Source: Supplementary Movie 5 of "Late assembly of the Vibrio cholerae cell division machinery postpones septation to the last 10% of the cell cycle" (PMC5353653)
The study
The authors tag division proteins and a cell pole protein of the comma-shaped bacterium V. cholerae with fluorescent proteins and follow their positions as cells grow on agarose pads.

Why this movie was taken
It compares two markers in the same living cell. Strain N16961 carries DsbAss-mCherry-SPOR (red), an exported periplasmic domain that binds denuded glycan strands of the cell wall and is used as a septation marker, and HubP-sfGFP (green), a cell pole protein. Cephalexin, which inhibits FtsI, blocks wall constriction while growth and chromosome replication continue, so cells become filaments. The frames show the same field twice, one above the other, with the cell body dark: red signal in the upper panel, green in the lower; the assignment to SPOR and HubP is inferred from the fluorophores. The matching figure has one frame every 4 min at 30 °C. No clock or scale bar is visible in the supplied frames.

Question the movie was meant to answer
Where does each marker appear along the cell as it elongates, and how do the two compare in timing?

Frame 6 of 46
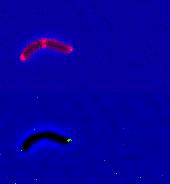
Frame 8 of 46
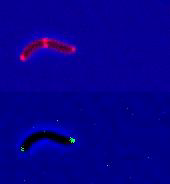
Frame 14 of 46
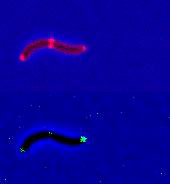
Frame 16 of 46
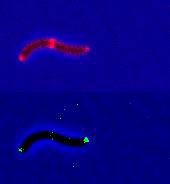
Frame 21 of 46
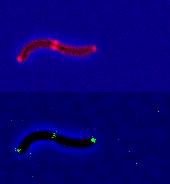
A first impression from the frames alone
HubP follows SPOR at three successive division sites that never constrict. Seen in frames: SPOR bands appear at about frame 4 (midcell), 24 (quarter site toward the weak HubP pole) and 27 (the other quarter site). HubP is first detectable there at about frames 11, 28-30 and 35, and no site narrows by frame 46. The repeat of the order within one cell argues against coincidence. Inference: a pole organiser can be captured by remodelled septal wall or a late division protein while FtsI is inhibited, so closing the septum is not needed for a site to gain pole identity. The exact lag is uncertain because HubP starts as pixel-sized specks near the detection limit.

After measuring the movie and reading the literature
Pole protein joins blocked division sites late
In one cholera bacterium whose division was blocked by an antibiotic, a marker of remodelled cell wall appeared at each of three planned division sites and a cell-pole protein followed 12 to 36 minutes later although no site closed, which the authors themselves report and show.

The test the finding most needs, raw channels at matched sensitivity, cannot be run: these are display-scaled overlays. Within that limit the order is seen at 3 of 3 sites in this one cell, and at 1 of 1 site in the only other movie with both markers.

The cell grows from 47 to 154 pixels without dividing. A SPOR band, the mark of septal wall stripped of its peptides, forms at midcell at frames 4-5, then at the left quarter site at 24-25 and the right one at 26-27. HubP specks follow at 11, 28 and 35, and lasting signal at 16, 32 and 37. At 3 min per frame the lag is 12 to 36 min by these criteria.

Several measurements go against a strong reading. Green is clipped, and raising its threshold stretches the midcell lag from 6 to 19 frames. One green speck at the right quarter site precedes SPOR. In Movie 6 the lag is only 0-2 frames. In Movie 4 FtsK comes long before HubP at midcell, but red is noisy, and two quarter sites have FtsK with no clear HubP by the end. So HubP is not shown to reach every unclosed site.

The claim that no site narrows is too strong. None closes, but the right quarter site is about 15% narrower before lasting HubP, and Movie 4 midcell about 22%. A midcell dip before SPOR, and only 4% at the left quarter site, prevent calling this real constriction.

The best reading is late capture of HubP by remodelled wall or late division proteins, closure not being needed. The movies show order; cause and ligand are untested here. The authors' ftsI-ts filaments, with HubP only at poles and deep constrictions, support dependence on FtsI. One protein's presence is not pole identity.

This is the authors' own result. They state that HubP arrives after FtsK and SPOR, cite this movie, print this cell as Fig 5e, and propose wall structures or late proteins, naming LysM. Supplementary Fig 6c repeats the order with overexpressed HubP. The nearest outside case is Pseudomonas, where pilus parts reach future division sites under FtsI inhibition with the help of FimV.

What is left is small: figure frames later than first detection, a legend interval that conflicts with the supplement, and possible dents or HubP retention needing raw data. Score low.

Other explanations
1) Detection limit makes the order. For: clipped green, lag varies with threshold, Movie 6 gives 0-2 frames. Against: green stays at off-site level in left-quarter frames 25-27 and right-quarter frames 27-34 with SPOR present. The needed raw-data test cannot be run. About 20% as the whole explanation of the lag.
2) HubP follows shallow indentation. For: right quarter -15% before lasting HubP; Movie 4 midcell -22% before HubP in the HubP panel; authors see HubP at deep ftsI-ts constrictions. Against: left quarter only -4%, midcell dip precedes SPOR, Movie 4 dip does not deepen when HubP comes (-18%) and is -12% with wide error before FtsK (n=2). The authors argue against curvature. About 15%.
3) Limited supply or slow folding of HubP-sfGFP. For: pole signal also rises. Against: poles labelled from frame 1. About 10% as sole cause.
4) Red bleed-through into green. Against: SPOR bright while green is at background. Under 2%.
These overlap and do not sum to one.

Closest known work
PMC5353653 (source, opened): nearest; same cell, order and interpretation. Left over: threshold dependence of the lag and possible slight narrowing. PMC5285504 (opened, passages): in P. aeruginosa filaments with PBP3/FtsI blocked by cefsulodin, type IV pilus parts reach future division sites, needing FimV, a HubP homologue; other species and proteins. PMC8789113 (opened, passages): HubP LysM sufficient and necessary for polar targeting. PMC12918733 (opened, passages): P. putida FimV binds peptidoglycan and gathers at midcell before division. PMC9140986 (opened, passages): HubP and chromosome positioning; no site timing in passages read. PMC6895207 (abstract only): SPOR domains bind denuded glycan.

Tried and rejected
First site-trace script failed on short early cells, rewritten. Half-plateau timing for red was unusable because early background was missing. Dark-pixel width rejected as overlay-contaminated and replaced by flank-normalised widths. No off-site width null exists for short early cells or most of Movie 4. Axis tracing fails from Movie 6 frame 25 and in part of Movie 4 frames 66-75, so Movie 4 quarter sites were judged by eye. Width at the Movie 6 site was mapped, not quantified.

